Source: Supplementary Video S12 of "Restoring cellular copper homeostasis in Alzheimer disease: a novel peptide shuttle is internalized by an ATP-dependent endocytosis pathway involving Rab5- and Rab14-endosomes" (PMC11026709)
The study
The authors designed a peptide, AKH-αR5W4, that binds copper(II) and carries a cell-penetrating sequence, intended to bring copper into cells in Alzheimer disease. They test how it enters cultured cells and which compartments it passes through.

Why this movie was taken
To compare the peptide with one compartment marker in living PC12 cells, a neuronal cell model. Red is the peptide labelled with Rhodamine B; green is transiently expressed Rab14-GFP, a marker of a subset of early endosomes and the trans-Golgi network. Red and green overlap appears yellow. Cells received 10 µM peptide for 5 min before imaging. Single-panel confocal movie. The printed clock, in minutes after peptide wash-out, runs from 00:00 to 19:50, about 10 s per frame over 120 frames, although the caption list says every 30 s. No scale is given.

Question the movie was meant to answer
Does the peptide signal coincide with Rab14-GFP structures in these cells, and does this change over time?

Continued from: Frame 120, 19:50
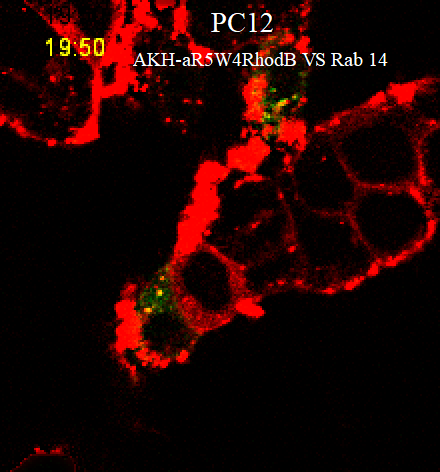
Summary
AKH-αR5W4 first collects at the PC12 surface, probably through its arginine- and tryptophan-rich part, and some enters vesicles. At 00:00 it outlines plasma membranes and forms thick deposits on exposed edges. Some puncta in the two Rab14-GFP cells already carry both signals, so part of the uptake probably happened during loading. By 00:30–00:40, and again at 05:50 and 08:30, Rab14 rims surround peptide-rich centres, as expected for cargo in an endosome lumen. From 06:30 to 08:00 and from 12:20 to 14:20, shared structures jostle beside the nucleus without dispersing. An upper-cell body or cluster recurs there until 19:50, suggesting slow-moving or retained cargo, although its identity across focus changes is inferred. Rab14-dominated patches show that some of these membranes hold little visible peptide. Focus drift explains many apparent gains and losses of shared puncta. It does not explain a second, slower change: the cytoplasm of the lower cell's unlabelled neighbour fills with diffuse peptide, about doubling between similar slices at 02:10 and 19:00. Most nuclei stay dark, and the surface pool dominates throughout. No fusion, fission or recycling was directly seen.

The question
Partly answered. Peptide coincides with a subset of Rab14-GFP structures in both expressing cells, from 00:00 to 19:50. The best evidence is the Rab14-edged vesicles with peptide centres at 00:30–00:40, 05:50 and 08:30, and the mixed perinuclear structures at 05:20, 10:50, 14:50 and 19:50. Saturated peptide deposits away from the expressing cells give almost no signal in the Rab14 channel, so peptide bleed-through does not create the overlap. The overlap is incomplete: at 17:20–17:50 a mostly Rab14-only patch lies near loaded membranes. In slices of similar level, the number of shared puncta shows no steady change. The large upper-cell body hints at progressive loading, with peptide rising from about half to nine tenths of its Rab14 signal between 00:00–00:40 and 06:30–07:50, but its identity over that gap is not certain. Only two cells express the marker, surface peptide may add false overlap, and Rab14 alone cannot separate early endosomes from trans-Golgi membranes.

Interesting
1. The lower cell's unlabelled neighbour is dark inside at 00:00, shows haze and a faint central nuclear spot by 04:00, and has a filled cytoplasm by 19:50. Two cells at the far side of the cluster show a weaker rise. A cell in the companion Rab5 movie goes further, its nucleus filling too, so some PC12 cells seem to admit peptide to the cytosol. Confidence is high that the haze increases, moderate that it is cytosolic, and low for the cause. Repeated illumination could contribute: a rhodamine-labelled TAT peptide releases itself from endosomes and damages membranes under light (PMC3056768). Z-stacks with a viability dye, a cytosolic-access reporter, and a group imaged only at the end would test it.

2. The upper-left cell, without visible Rab14-GFP, has few internal peptide puncta at 00:00 and more than twice as many by the end. Uptake may continue after wash-out, fed by surface peptide, without Rab14 overexpression. Confidence is moderate that these are vesicles, low that they are new, because focus drifts. Heparin or trypsin removal of surface peptide, followed by 3D counts, would test this.

3. Rab14 membranes rich and poor in peptide lie side by side (17:20–18:00), suggesting functionally distinct subdomains. In other cells Rab14 marks early-endosome buds formed at Golgi contacts (PMC10987540), so cargo might be sorted away from some of these membranes. Confidence is moderate for the difference, low for its cause. Co-imaging EEA1 and TGN46, with Rab14 knockdown, could identify each and test Rab14's role.

